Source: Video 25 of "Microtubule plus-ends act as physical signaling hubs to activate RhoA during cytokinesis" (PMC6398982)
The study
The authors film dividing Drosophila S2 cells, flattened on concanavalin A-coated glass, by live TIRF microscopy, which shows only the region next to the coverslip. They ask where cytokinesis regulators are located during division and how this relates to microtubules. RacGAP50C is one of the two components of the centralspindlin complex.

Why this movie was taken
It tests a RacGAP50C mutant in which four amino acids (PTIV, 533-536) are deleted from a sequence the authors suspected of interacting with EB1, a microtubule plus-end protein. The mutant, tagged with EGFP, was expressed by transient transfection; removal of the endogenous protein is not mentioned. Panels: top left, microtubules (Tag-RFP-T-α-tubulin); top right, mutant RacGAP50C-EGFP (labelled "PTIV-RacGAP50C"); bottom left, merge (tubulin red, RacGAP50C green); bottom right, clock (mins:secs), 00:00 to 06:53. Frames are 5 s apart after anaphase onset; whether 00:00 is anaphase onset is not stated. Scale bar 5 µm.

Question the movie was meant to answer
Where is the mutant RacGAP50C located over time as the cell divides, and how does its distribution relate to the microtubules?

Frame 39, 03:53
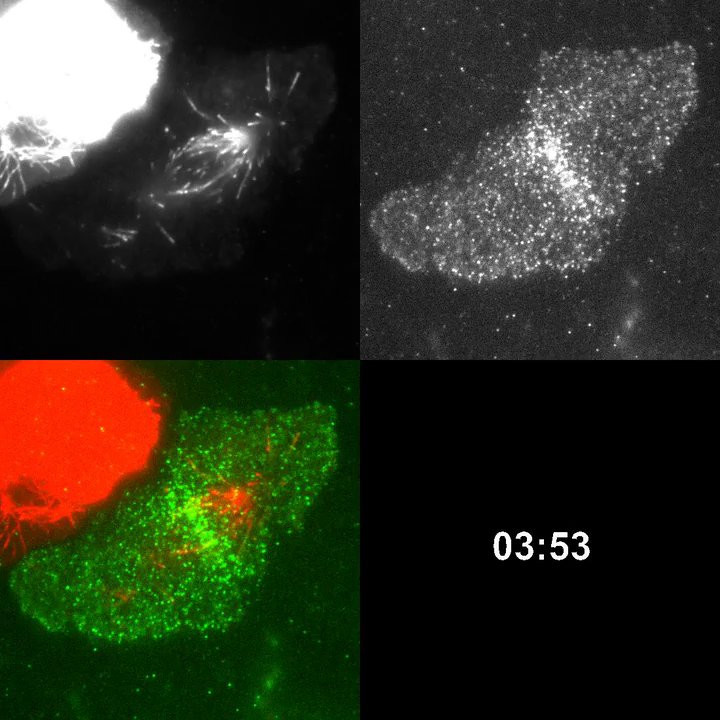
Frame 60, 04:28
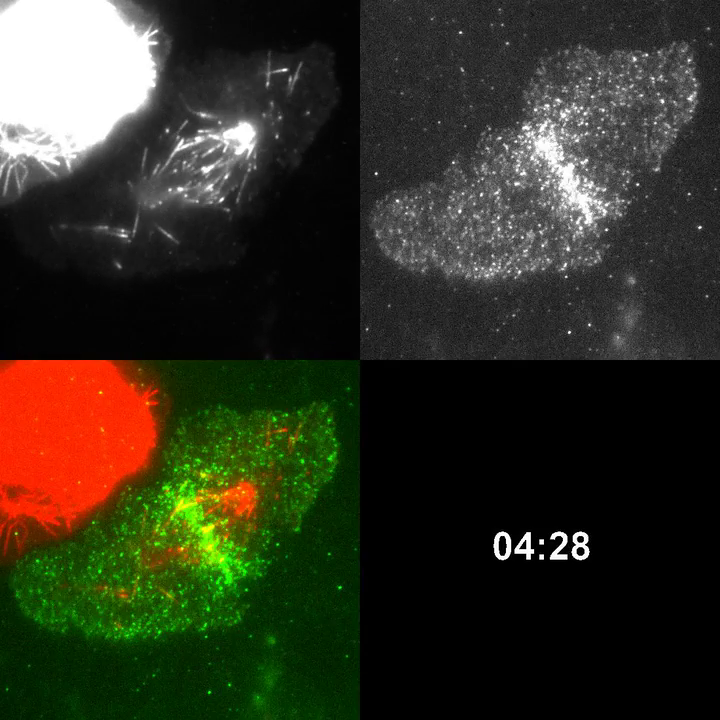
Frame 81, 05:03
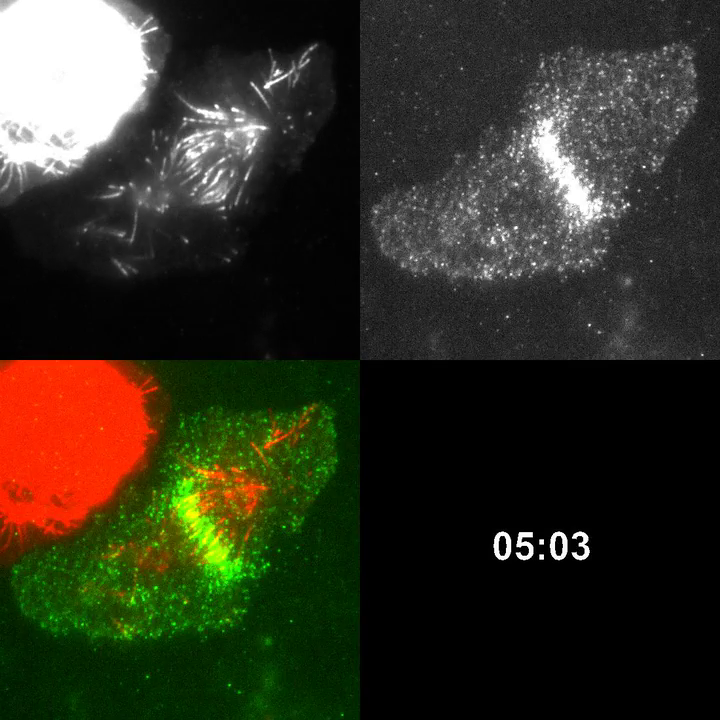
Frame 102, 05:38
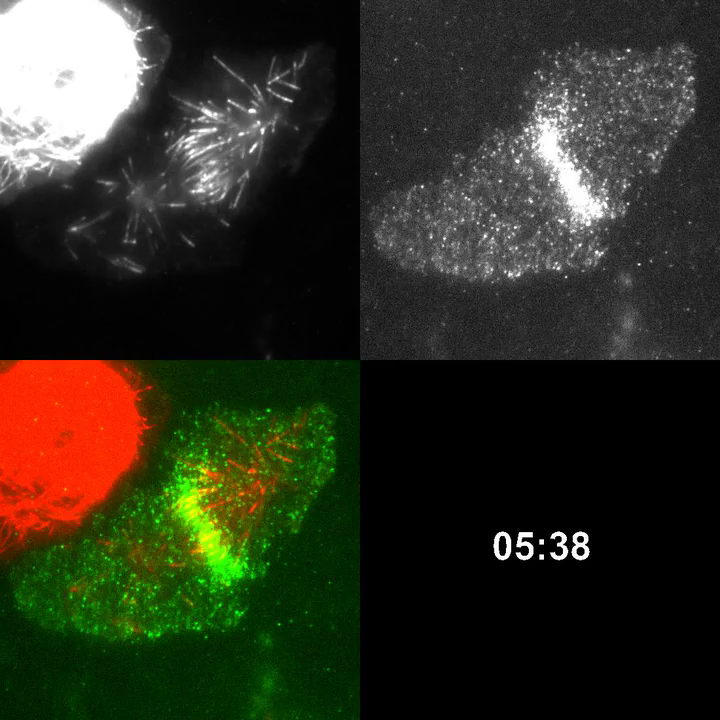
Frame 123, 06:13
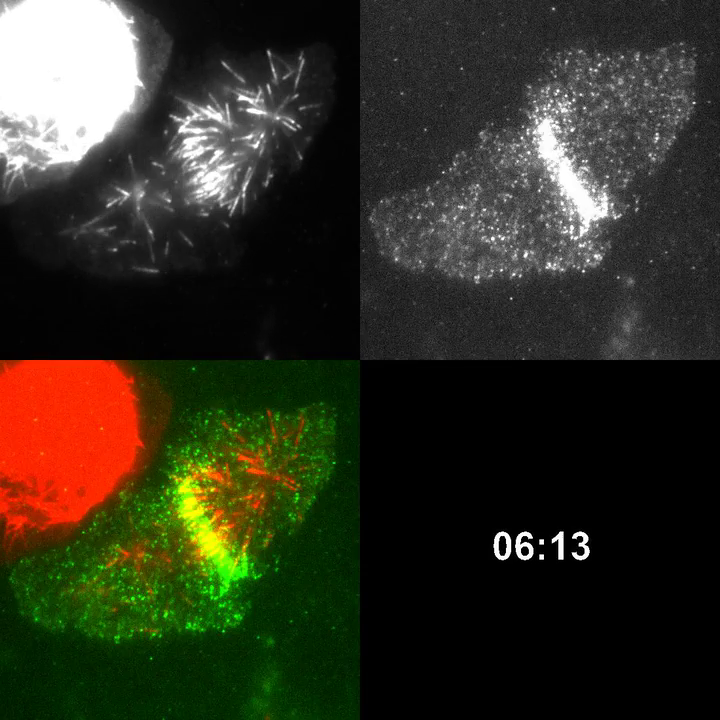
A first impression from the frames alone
The RacGAP50C mutant lacking PTIV builds a lasting equatorial band without sustained loading on astral tips. Seen: mutant puncta condense into a stripe (03:38-03:53) and then a dense band that persists to 06:53. Many well-resolved astral microtubules show no lasting mutant cap. From the notes on the companion full-length movie: wild-type clusters cap polar and equatorial tips. Inference: tip loading and equatorial enrichment are separable. PTIV would serve the first, while Pavarotti, bundled microtubules, the membrane or endogenous RacGAP50C would supply the second. This is one cell, with endogenous protein probably present, and EB1 binding was not measured.

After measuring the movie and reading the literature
Mutant division protein reaches equator, mostly skips tips
In one dividing fly cell, a RacGAP50C protein missing four amino acids gathers in a lasting stripe at the equator but almost never caps microtubule ends strongly, as the paper reports, although weak loading remains and one bundle at the lower edge held some mutant for about a minute.

The decisive tests of mechanism are missing: mutant-expressing cells without endogenous RacGAP50C, and EB1 binding by the mutant. What follows concerns where the protein goes in one mutant cell.

During anaphase, centralspindlin (RacGAP50C with the kinesin-6 Pavarotti) gathers at the equatorial overlap region and, for some minutes, on the ends of astral microtubules. The movie asks what happens when four residues (PTIV) of a suspected EB1-binding motif are removed.

The band is real. Mutant puncta condense from about 03:38, and the equator-to-pole ratio rises from 1.3 to 4.4, an underestimate because the band clips. Its lower right end extends beyond the microtubules visible near the glass, which fits a cortical share; deeper microtubules cannot be excluded.

The tip defect is real but partial. Strong end signal occurs in 1 of 316 mutant segments against 103 of 233 in the full-length cell of Video 3, where random placements give 7-8%. The C-terminal truncation resembles the mutant (6 of 242). Added spots of five times the polar mean were all detected, spots equal to it never, so only strong caps are excluded. Against a clean loss, 13% of mutant ends pass a level that 5% of random placements pass, and microtubules in both halves are slightly greener than their surroundings.

One bundle at the lower polar edge stands out. It exceeded matched edge placements in 12 of 14 images between about 04:58 and 06:03, with an untidy end. Microtubules of the same tubulin brightness in the upper half seldom reach this level, so bleed-through is unlikely. Whether the protein sits at plus ends or along the bundle is unresolved, and the bundle was chosen after it was seen. "No lasting cap" should read "almost no strong caps".

The interpretation, that tip loading and equatorial enrichment can be separated, is the authors' own. They report normal midzone and cortical localization in 26 cells with tip-tracking in about 23%, against about 80% for wild type, and show this cell in Figure 5G. Full-length protein still reaches tips when the endogenous copy is depleted, but the unfused mutant is not shown under that condition in the figures opened, so endogenous protein may carry it to the equator. Earlier work supports a Pavarotti route in flies and a membrane-binding domain in worms.

This is therefore a correct re-reading of a published result. The one unreported detail is most simply leaky tip loading. A useful next step is to score the mutant at EB1-marked ends after depletion of the endogenous protein, in many cells.

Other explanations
(a) Endogenous RacGAP50C/MKLP1 carries the mutant to the equator: not excluded, about 35% as a contributor. Full-length transgene still reaches midzone and tips after endogenous RacGAP50C RNAi, but the only mutant still shown under that RNAi is the EB1 fusion. (b) Expression and diffuse puncta hide caps: strong ones no (240/240 simulated spots found at 5x), weak ones yes (0/240 at 1x); about 10% for the main contrast. (c) Stage: Figure 1B puts full-length tip loading from 1.33-1.55 min after anaphase onset; if mutant anaphase is near 03:15 (inferred from the figure clock), frames 76-147 cover about 1.6-3.6 min, a comparable time. Full-length strong ends remain 48/161 late, though by z score they fade to 1.30. About 10%. (d) Low-pole bundle is tubulin bleed-through or edge brightness: at matched tubulin brightness (60-90, 90-160) 6/7 and 5/9 low-pole objects exceed 1.5 against 10/84 and 3/179 upper ones; edge depth was matched in a check. About 5%; the 10/84 show such values are not unique to it. (e) Misfolding near the GAP domain: only a homology model addresses it; about 20%.

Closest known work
PMC6398982 (source, opened): same cell, same conclusion, 26 cells; nearest. Left as new: only the passing load on one low-pole bundle in one cell. PMC4838857 (Tao 2016, opened in part): Drosophila Pav/kinesin-6 forms a wide equatorial cortical band that narrows and needs Tum/RacGAP for the central spindle; no PTIV deletion. PMC4552957 (opened in part): the CYK-4 C1 domain gives membrane association in C. elegans; no tips. Breznau 2017 (Xenopus MgcRacGAP, SxIP): known only as cited by the source; not found in a check. PMC2742194 (kinesin-6 at the S2 cortex): not in the open collection, not read.

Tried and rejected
Bleed-through as the cause of the low-pole signal: my first control used dimmer bundles (tubulin 32-57 against mostly 60-116), so it was repeated at matched brightness. My first sensitivity claim for caps as bright as Video 3's was extrapolated from 3x spots; 5x and 8x were then run. My statement that the low-pole signal was near control by frame 124 was too tidy: frame 127 reads 1.84. Video 22, first judged by eye, was measured. The first tip script returned nothing and was rewritten. Duplicate images removed. The half-to-half difference was not taken as biology: one cell. Searches found no other test of this motif.

